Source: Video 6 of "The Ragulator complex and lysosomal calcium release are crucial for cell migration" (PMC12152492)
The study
The authors use cell lines and mouse cells to ask how lysosomes, the lysosomal calcium channel TRPML1 and a lysosome-anchored protein complex (Ragulator) relate to actomyosin-based migration of immune cells.

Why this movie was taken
It is the solvent (DMSO) control for a companion movie of cells given MLSI-3, a TRPML1 antagonist. Mouse bone marrow-derived dendritic cells, LPS-treated, were labelled with LysoTracker Red DND-99 (red, lysosomes), placed in a 3D type I collagen gel in a chemotaxis slide, and exposed to the chemokine CCL19 added on one side; which side is not stated. Single panel: red fluorescence over a grey image of the cells (apparently transmitted light). Confocal time-lapse, 1-min intervals; 27 frames, no printed clock. The white bar in the first frame is unlabelled; the matching figure gives 30 µm, probably the same here.

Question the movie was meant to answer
Where is the lysosome signal within dendritic cells in the gel, and does its position change over time as the cells move or change shape?

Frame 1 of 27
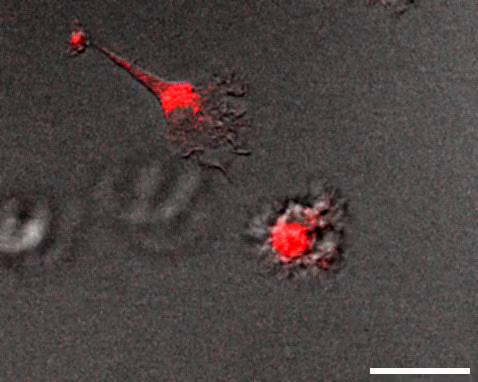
These are LPS-matured mouse dendritic cells, which in the body crawl through tissue to lymph nodes by following CCL19 with the receptor CCR7. In other work on 3D matrices, actin-rich protrusions explore ahead while myosin II contracts the rear, squeezing the body through the pores with little need for strong adhesion. Lysosomes could feed into that contraction by releasing calcium through TRPML1. This DMSO control asks where lysosomes sit while the channel is not blocked.

LysoTracker accumulates in acidic compartments, so it reports lysosomes along with some late endosomes. The upper cell is already strongly polarised: ruffled, branching veils spread from one side of the body, and a thin process of roughly 30 µm leaves the other, ending in a labelled knob. Its lysosomes are packed into the body at the base of this process, with weaker signal along it and very little in the veils. The process is probably a trailing uropod still caught in the collagen, but one frame cannot show direction of travel. The lower cell is compact, its lysosomes clustered in one mass to one side and its veils extending mostly on the other, with a few labelled spots among them. Both cells therefore start with lysosomes set apart from most of the protrusive membrane.

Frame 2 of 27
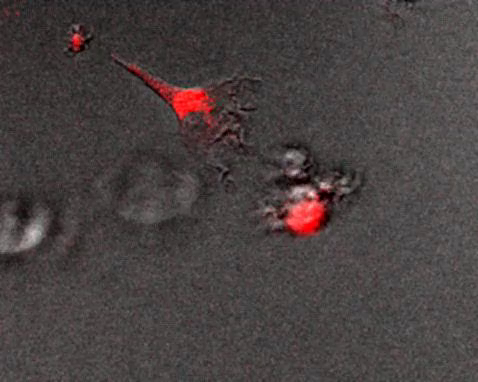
Both dendritic cells are now moving with their lysosomes at the back, which supports the earlier guess that the thin process is a trailing tail. The upper cell body advances about 3 to 4 µm toward its veils, while the tail's tip pulls in by roughly 7 µm and no longer visibly joins the labelled knob. The knob stays put, so the tail has probably torn free under rear contraction and left a fragment holding acidic compartments in the collagen; a tether too thin or out of focus to see remains possible.

The lower cell shifts faster, its lysosome mass travelling about 8 µm in one minute. It withdraws the protrusions that lay behind and beside it and extends separate lobes ahead, including a rounded one with almost no LysoTracker signal. Actin probably drives these exploratory lobes while myosin II pushes the body after them. Lysosome position fits a role in rear contraction but does not prove one.

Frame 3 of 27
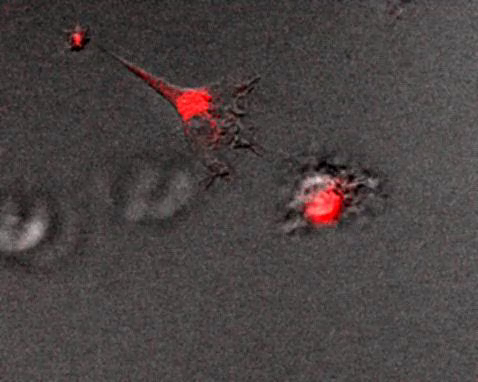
The upper dendritic cell is still tethered behind: a very thin thread now runs from its tail almost to the labelled knob. This weakens my earlier reading that the tail had torn free. The thread was probably too thin or out of focus to see, and the knob may still anchor the cell. Its body barely advances while its veils keep remodelling and a separate branched protrusion enlarges, so exploration continues without much net movement. Its main lysosome mass stays at the tail base. LysoTracker spots ahead of it outline an unlabelled round zone, probably the nucleus, which would place most lysosomes behind it, although a large vacuole is possible.

The lower cell carries its lysosome mass forward by almost 7 µm, about two-thirds of the mass's diameter. It loses the separate rounded lobe, by retraction, merging or leaving focus, and spreads veils farther along the direction of travel. The mass stays compact near the rear, moving with the cell.

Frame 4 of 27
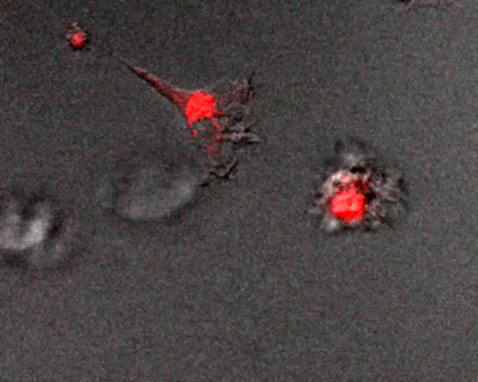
The lower dendritic cell keeps migrating as one polarised unit: its lysosome mass and the outer edge of its veils both move forward by roughly 7 µm. It withdraws the long protrusion that trailed behind, leaving short projections around the body, and raises a lobe to one side. The lysosome mass stays compact and rear of centre, while some LysoTracker signal lies between it and that lobe. The bias is therefore strong but not absolute.

The upper cell moves its body only about 2 µm, and its veils reshape without reaching farther, so the body is closing on its own front. The tail narrows and its labelled part shortens toward the body, as rear contraction pulling against a held tether would produce. The thread is fainter and the knob has not moved, so attachment remains unresolved. The unlabelled round zone persists ahead of the lysosome mass and travels with the cell, favouring a nucleus over a passing vacuole.

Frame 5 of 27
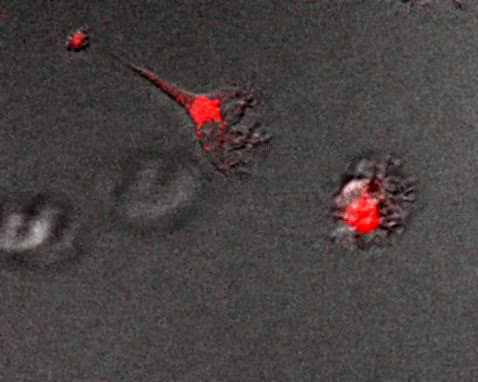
The lower dendritic cell is changing course while staying fast: its lysosome mass moves about half its diameter along a path turned by roughly 45° from the last step, and its veils spread into a crescent that includes the new direction. Short, fine projections behind the mass may be retraction fibres. A smooth, weakly labelled dome beside the mass could be nucleus or cytoplasm.

The upper cell is consolidating its front while its rear stays under tension. Its separate protrusions, including the branched one to the side, give way to one broader fan of veils that reaches slightly farther forward. Actin growth and retraction probably reshape them together. The lysosome mass advances only a fraction of its diameter and stays at the tail base. LysoTracker spots still outline the probable nucleus, now better described as diagonally ahead of the mass than directly in front. The thread toward the unmoving knob is clearer again and the tail slimmer, supporting a stretched tether, although contact with the knob is not visible. In both cells, lysosomes follow the body while the veils change independently.

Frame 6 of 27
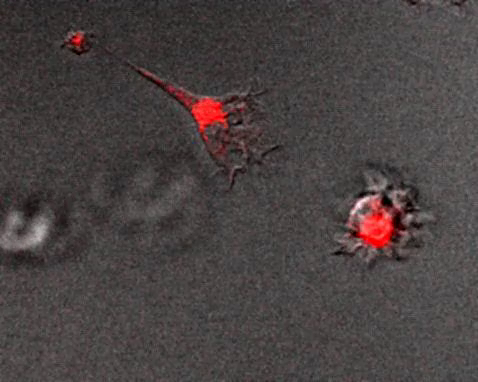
The lower dendritic cell keeps advancing as a unit while probing in several directions. Its lysosome mass moves by over half its diameter, and the neighbouring dome travels with it. The dome now shows a clearer rim around a weakly labelled interior, favouring a nucleus, though focus may contribute. On this step the mass lies beside or slightly ahead of the dome, so "rear of centre" is too strong for this cell; its lysosomes are better called off to one side. Pointed projections spread both ahead and behind, so protrusion is not confined to the front.

The upper cell advances only slightly, but its fan sends out several long, finger-like tips, probably actin-driven probes of the collagen. Its lysosome mass remains at the tail base despite this remodelling. The tail stays taut and the knob unmoved; fine projections around the knob leave open whether it is a tethered cell fragment or separate membrane-bound material.

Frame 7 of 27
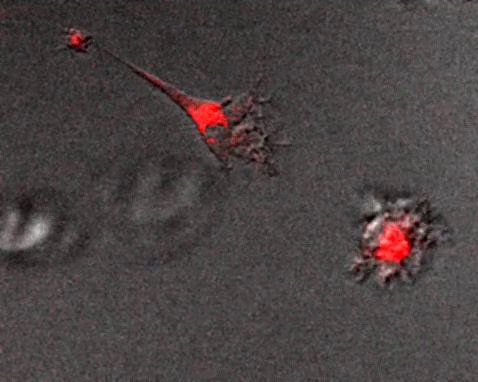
The lower dendritic cell moves ahead while protruding almost all around its body, so its front-rear polarity is harder to read. Its lysosome mass advances by more than half its diameter and becomes more angular, but stays compact. The mass now sits near the centre of the ring of veils, so my "off to one side" no longer fits the whole outline. The dome that probably marks the nucleus persists beside it, behind relative to travel, but is smaller and less distinct, probably because the cell rotated or changed focal depth. Weak LysoTracker signal among the veils suggests that a few acidic compartments enter them.

The upper cell's body has stalled, yet its fan still remodels: the long side-pointing tips shorten while a fine tip extends forward. Its lysosome mass tapers into the tail, and the thread can be followed nearly to the unmoved knob. A held tether under tension could explain the stall, though weak forward traction could too. Protrusion here is uncoupled from body and lysosome movement.

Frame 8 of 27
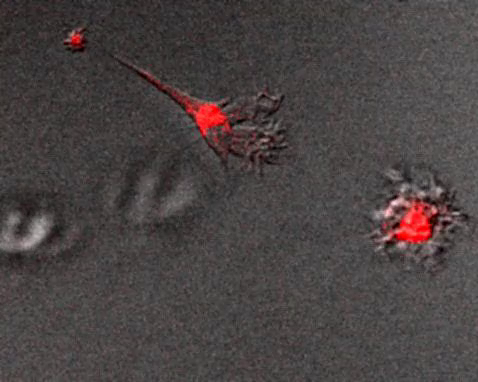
The lower dendritic cell turns sharply without slowing: its lysosome mass travels about 8.6 µm, its longest step so far, along a path nearly at right angles to the last one. The mass keeps its angular shape, with a weaker LysoTracker strand now pointing backward, while veils still surround it. Having protrusions on all sides a minute earlier may have let it pick a new front without first rebuilding one. This cell therefore migrates quickly with a nearly central lysosome cluster, so rapid movement here does not require an obviously rear-placed one.

The upper cell is rebuilding its front while its body barely moves. Its fan reaches farther forward, splitting into many fine tips and a separate, looped branch to the side, so actin-driven protrusion has probably picked up again after the stall. The lysosome mass becomes rounder but stays at the tail base, and the unlabelled zone that marked the probable nucleus is no longer clear, perhaps through a shift in focus or rotation. The tail now visibly ends well short of the knob. That could mean the tether has let go, but a similar gap closed in frame 3, and the body has not sprung forward. The knob stays in place and becomes more compact.

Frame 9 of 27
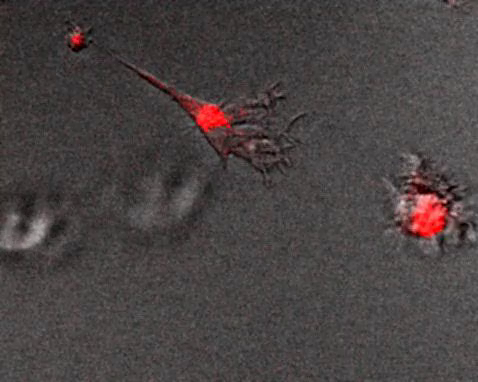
The lower dendritic cell is repolarising as it travels. It withdraws most of the veils that trailed behind, leaving a short fringe and one fine projection, and builds a taller veil ahead and to one side, plus a separate lobe on the other. Its lysosome mass advances about half its diameter and rounds up, now sitting nearer the rear edge than last minute. The near-central position was therefore brief, and depended as much on where the cell put its veils as on where the lysosomes went. Weak LysoTracker signal extends into the base of the new veil, but little reaches its tips.

The upper cell's body hardly moves, while its fan divides into longer branches, one a curved tip reaching well beyond the old front. A faint thread again runs almost to the unmoved knob, weakening the idea that the tether let go. This cell probably remains held behind, with front growth stretching it rather than carrying its lysosomes forward.

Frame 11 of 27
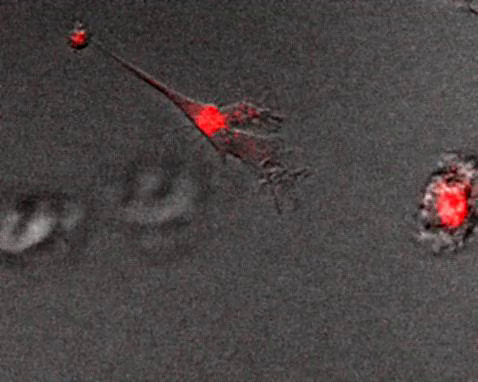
The upper dendritic cell is sorting its front into two competing arms while its body stays held. The fan narrows into two arms divided by a clear cleft. The curved tip is withdrawn, and the arm in line with the tail lengthens, ending in fine, probably actin-rich branches. LysoTracker spots now extend well into both arms, though not to their tips, so my view that front growth leaves lysosomes behind was too strict. Motors on microtubules or cytoplasmic flow could carry these compartments, and flatter arms in focus would also make them easier to see. The main mass stays at the tail base, and the thread still points to the unmoved knob.

The lower cell slows to about 4 µm per minute, from nearly 7 before, its lysosome mass covering about 8 µm in two minutes. It first shifts partly toward the tall veil, then turns away as veils are rebuilt around the body. The mass lengthens across the direction of travel, perhaps through squeezing or rotation. The cell's front is leaving the field, so its front-rear bias can no longer be judged reliably.

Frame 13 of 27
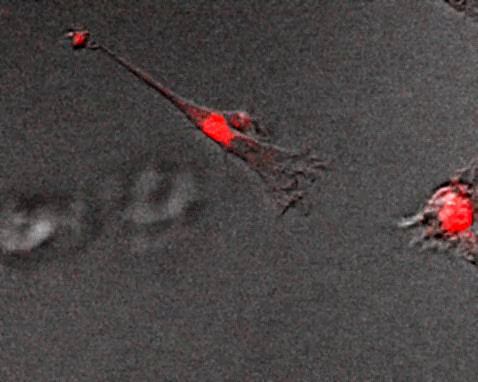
The upper dendritic cell is resolving the competition between its two arms, and its stalled body starts to move while still tethered. The side arm is withdrawn over both minutes into a short stub that still holds LysoTracker signal, while the arm in line with the tail lengthens and spreads fine branches. In other dendritic cells, local microtubule loss triggers actomyosin contraction that pulls back losing protrusions [PMC7265309]; the same may happen here, although the frames do not show which forces act. The lysosome mass advances about 1 µm in the first minute and 2 µm in the second, after nearly standing still since frame 7, and elongates along the cell's axis, but stays at the tail base. The thread now ends in a small loop touching, or nearly touching, the knob, which also sends out new projections. This is the strongest evidence so far that the knob is a held part of the cell.

The lower cell nearly stalls, its lysosome mass rounding and shifting only about a quarter of a diameter in two minutes. A smooth, weakly labelled edge reappears beside the mass, and a narrow spike extends backward, perhaps a fibre left attached to collagen.

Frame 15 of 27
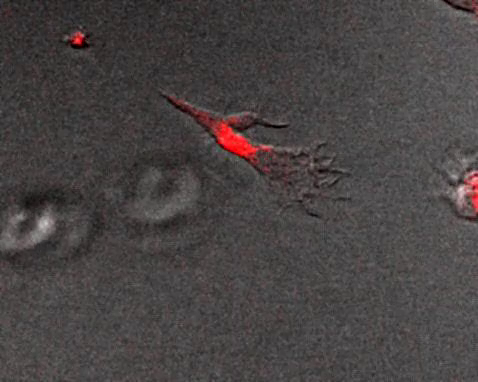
The upper dendritic cell has probably broken free at its rear, and its body, already starting to move, picks up speed. Within the first minute its tail snaps back from about 40 to 21 µm, then barely shortens further, as expected when a stretched tether lets go and elastic tension, perhaps with myosin II contraction, pulls it in. No thread reaches the knob, which stays put with its LysoTracker signal, so the cell probably left behind a fragment holding acidic compartments. Unlike earlier gaps, this one comes with clear body movement: the lysosome mass advances about 3 µm in each minute, up from 2 µm in the minute before. It also stretches into the base of the fan, while the fan's fine tips stay almost unlabelled. Release may help the body along but did not start its movement. The side arm regrows a long, thin tip, so I called the competition resolved too early.

The lower cell moves again, its lysosome mass crossing the field edge. A smooth, weakly labelled zone, perhaps the nucleus, trails the visible signal, but its full lysosome distribution can no longer be judged.

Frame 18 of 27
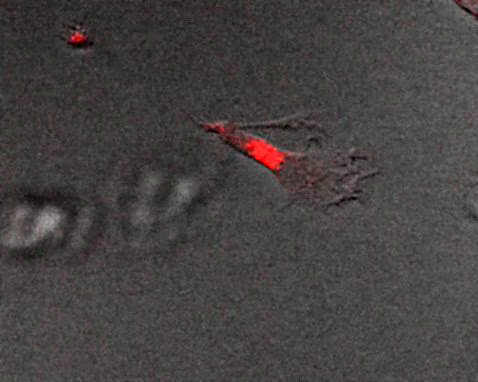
The upper dendritic cell is now migrating as a whole, its rear catching up in jumps rather than smoothly. Its lysosome mass advances about 4.6 µm in the first minute, its fastest so far, then nearly 3 µm in each of the next two, while the front of the fan moves about as far. The tail tip hardly moves in that fastest minute, jumps forward by about 11 µm in the second, then creeps on with a faint thread behind. It was probably pinned again, so freeing the rear seems to take several detachments rather than one, and the body did not have to wait for this one. Myosin II contraction is a likely but unseen driver.

The side arm grows longer and thinner, yet its root stays nearly in place as the body passes, ending up close to the tail. LysoTracker signal fades from the arm, and its compartments may have rejoined the body. The main mass stays in the rear half, but a weakly labelled stretch now separates it from a small cluster in the tail, so "at the tail base" no longer fits well.

The lower cell's lysosome mass has left the field, with at most a trace of the cell still at its edge. At the field corner, a third cell passes with only weak LysoTracker signal in its visible part.

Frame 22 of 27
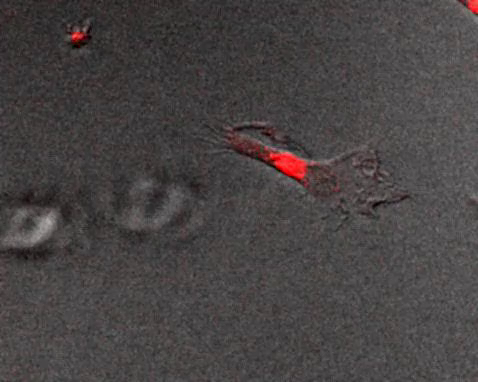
The upper dendritic cell is now crawling as a coordinated unit but more slowly: its lysosome mass covers about two-thirds of its length in four minutes, and the tail tip advances about as far. The tail moves most in the first minute, then creeps while its pointed tip becomes a blunt end trailing several fine fibres, probably retraction fibres. Many weak attachments may now be released gradually, instead of one long tether snapping. The LysoTracker cluster in the tail disperses into weak signal, leaving the compact main mass ahead of it.

The fan splits into separate branched groups, then becomes a broad, nearly unlabelled veil reaching farther forward. Spots again outline a round zone just ahead of the mass, supporting a nucleus in front of most lysosomes. The side arm shortens and bends toward the body in the last minute. LysoTracker reappears near its end, so my suggestion that its compartments had rejoined the body was premature. The abandoned knob keeps its signal and still reshapes its projections, perhaps retaining active actin.

Two other cells add to the picture at the field edge. Veils reappear for about three minutes where the lower cell left, so that cell is probably still close by and probing. The third cell's bright lysosome mass now crosses the corner, after its veils and a weakly labelled stretch had passed, so its lysosomes also travel behind its front.

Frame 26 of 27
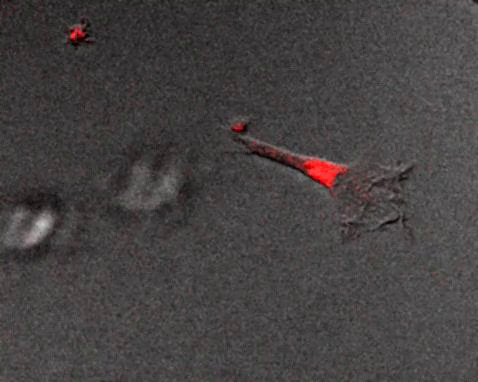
The dendritic cell is stretching again between a held rear and an advancing body, and is probably shedding its side arm. The arm first folds back into a hook joined to the tail tip, then rounds into a compact ball. The ball stays put as the thicker part of the tail slides away over the last two minutes. Its LysoTracker signal brightens, probably because acidic compartments are crowded together as it rounds up, though focus may contribute. It resembles the first knob, but a fine strand from the tail still ends close by, so separation is not proven.

The lysosome mass advances steadily at about 2.5 µm per minute, nearly one mass length in all, while the tail tip lags and the tail thins and lengthens by about half, from 14 to 21 µm. Gradual release of weak attachments, my last suggestion, was therefore incomplete: the rear is still partly held, yet the body moves slightly faster than before. The front gains little ground and widens instead, with scattered LysoTracker spots in its inner part. The main mass stays behind the fan, flaring toward it.

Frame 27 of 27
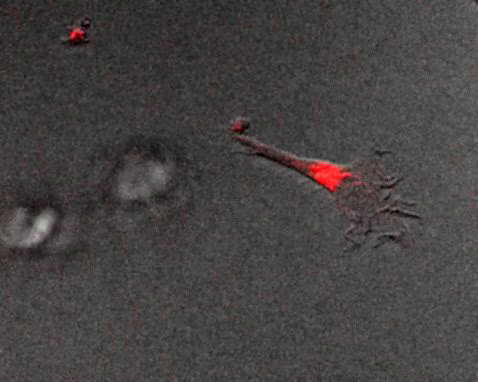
The dendritic cell ends the movie still held at its rear while it probes ahead. Its lysosome mass advances by only a small fraction of its length and the tail tip stays beside the rounded ball, so the tail stretches slightly. The ball swells a little and its LysoTracker signal dims, so the brightening I linked to crowding may have been partly focus; dispersal or lost acidity could also explain the dimming. Separation remains unproven.

The broad veil gives way to several fine, branched tips, some reaching farther forward and almost unlabelled, probably through local actin growth and retraction. LysoTracker spots again outline a round zone just ahead of the mass, supporting a nucleus in front of most lysosomes.

Across the movie, this cell's lysosomes travel with the body, mostly behind the veils, though some enter protrusions and left-behind pieces. The faster lower cell's bias was more variable. Position alone cannot show that lysosomes drive contraction.

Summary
Chemokine-exposed dendritic cells crawl by extending probably actin-rich veils while their rear must release from the collagen; known work assigns rear contraction to myosin II. Two cells did this differently. The lower cell, compact and without a long tail, carried its lysosome mass about 42 µm in the first 8 min (frames 1–9) along a bent path of about 54 µm, turning by roughly 45° at frames 4–5 and 90° at frames 7–8. It then slowed and left the field after about 14 min; veils showed again at its exit point in frames 19–21. The upper cell began with a tail held near a labelled knob. Over 0–12 min its veils remodelled and split into competing arms while its body advanced slowly, stalling at about 6–10 min and starting again at 10–12 min. At 12–13 min its tail recoiled from about 40 to 21 µm and the knob stayed behind. From frames 15 to 27 (14–26 min), its lysosome mass covered about 30 µm, roughly twice its earlier mean speed, despite renewed pinning of the tail. Its side arm ended as a labelled ball beside the tail tip. Throughout, about two-thirds or more of this cell's LysoTracker signal stayed in one cohesive mass that travelled with the body.

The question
Partly answered. In the upper cell, lysosomes lie mainly behind the veils, first at the tail base (frames 1–13), later in the rear half and just behind the probable nucleus (frames 15–27). The mass advances, elongates and reshapes with the body but never relocates to the front. Some signal enters arms (frame 11), the tail and left-behind pieces. This agrees with lysosomes reported in the body and rear of dendritic cells contracting in collagen [PMC8184920]. The lower cell is less consistent: rearward in frames 1–2, beside the dome in frame 6, nearly central in frames 7–8, and nearer the rear in frame 9. A third cell, seen only at the field corner, passes with veils first and its bright mass later (frame 19). Only two cells can be followed fully, without nuclear or membrane markers or a known CCL19 direction. Position does not show TRPML1 activity or lysosome-driven contraction.

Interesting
1. The abandoned knob, its labelled core about 4 µm across, keeps most of its LysoTracker signal and reshapes its projections to the end. It may be a cell fragment with working acidic compartments and actin; origin from this cell is likely, autonomy uncertain. Other dendritic cells fragment when microtubules or Lfc are lost [PMC7265309], so shedding in a solvent control is worth counting. Membrane dye and LifeAct imaging from before detachment, then photobleaching for continuity, would test it. The later ball may form similarly, but its separation is unproven.

2. Rear release alone does not explain the upper cell's speed. Its body restarted (1.2, then 2.0 µm/min) as one arm won, before the tail recoiled; its fastest minute (4.6 µm) came while the tail was pinned again, and it kept about 2.5 µm/min in frames 22–26 as the tail stretched by half. Settling on one front may matter as much as freeing the rear; moderately sure for this one cell. Laser-cutting tails or side arms and comparing speed, with and without myosin II inhibition, would test it.

3. An unlabelled round zone repeatedly lies ahead of the lysosome mass (frames 5, 22 and 27). If it is the nucleus, lysosomes may cluster at the microtubule-organising centre, which lies mainly behind the nucleus in migrating dendritic cells [PMC7265309]. In the companion MLSI-3 movie, the best-seen cell shows the reverse: a similar zone at its tail base, with LysoTracker filling the body ahead of it and entering the veils. One cell per movie proves nothing, but TRPML1 block may change nucleus–lysosome order. The zone's identity is fairly likely; the link is speculative. Nuclear dye, a centrosome marker and microtubule depolymerisation in many cells of both groups would test it.

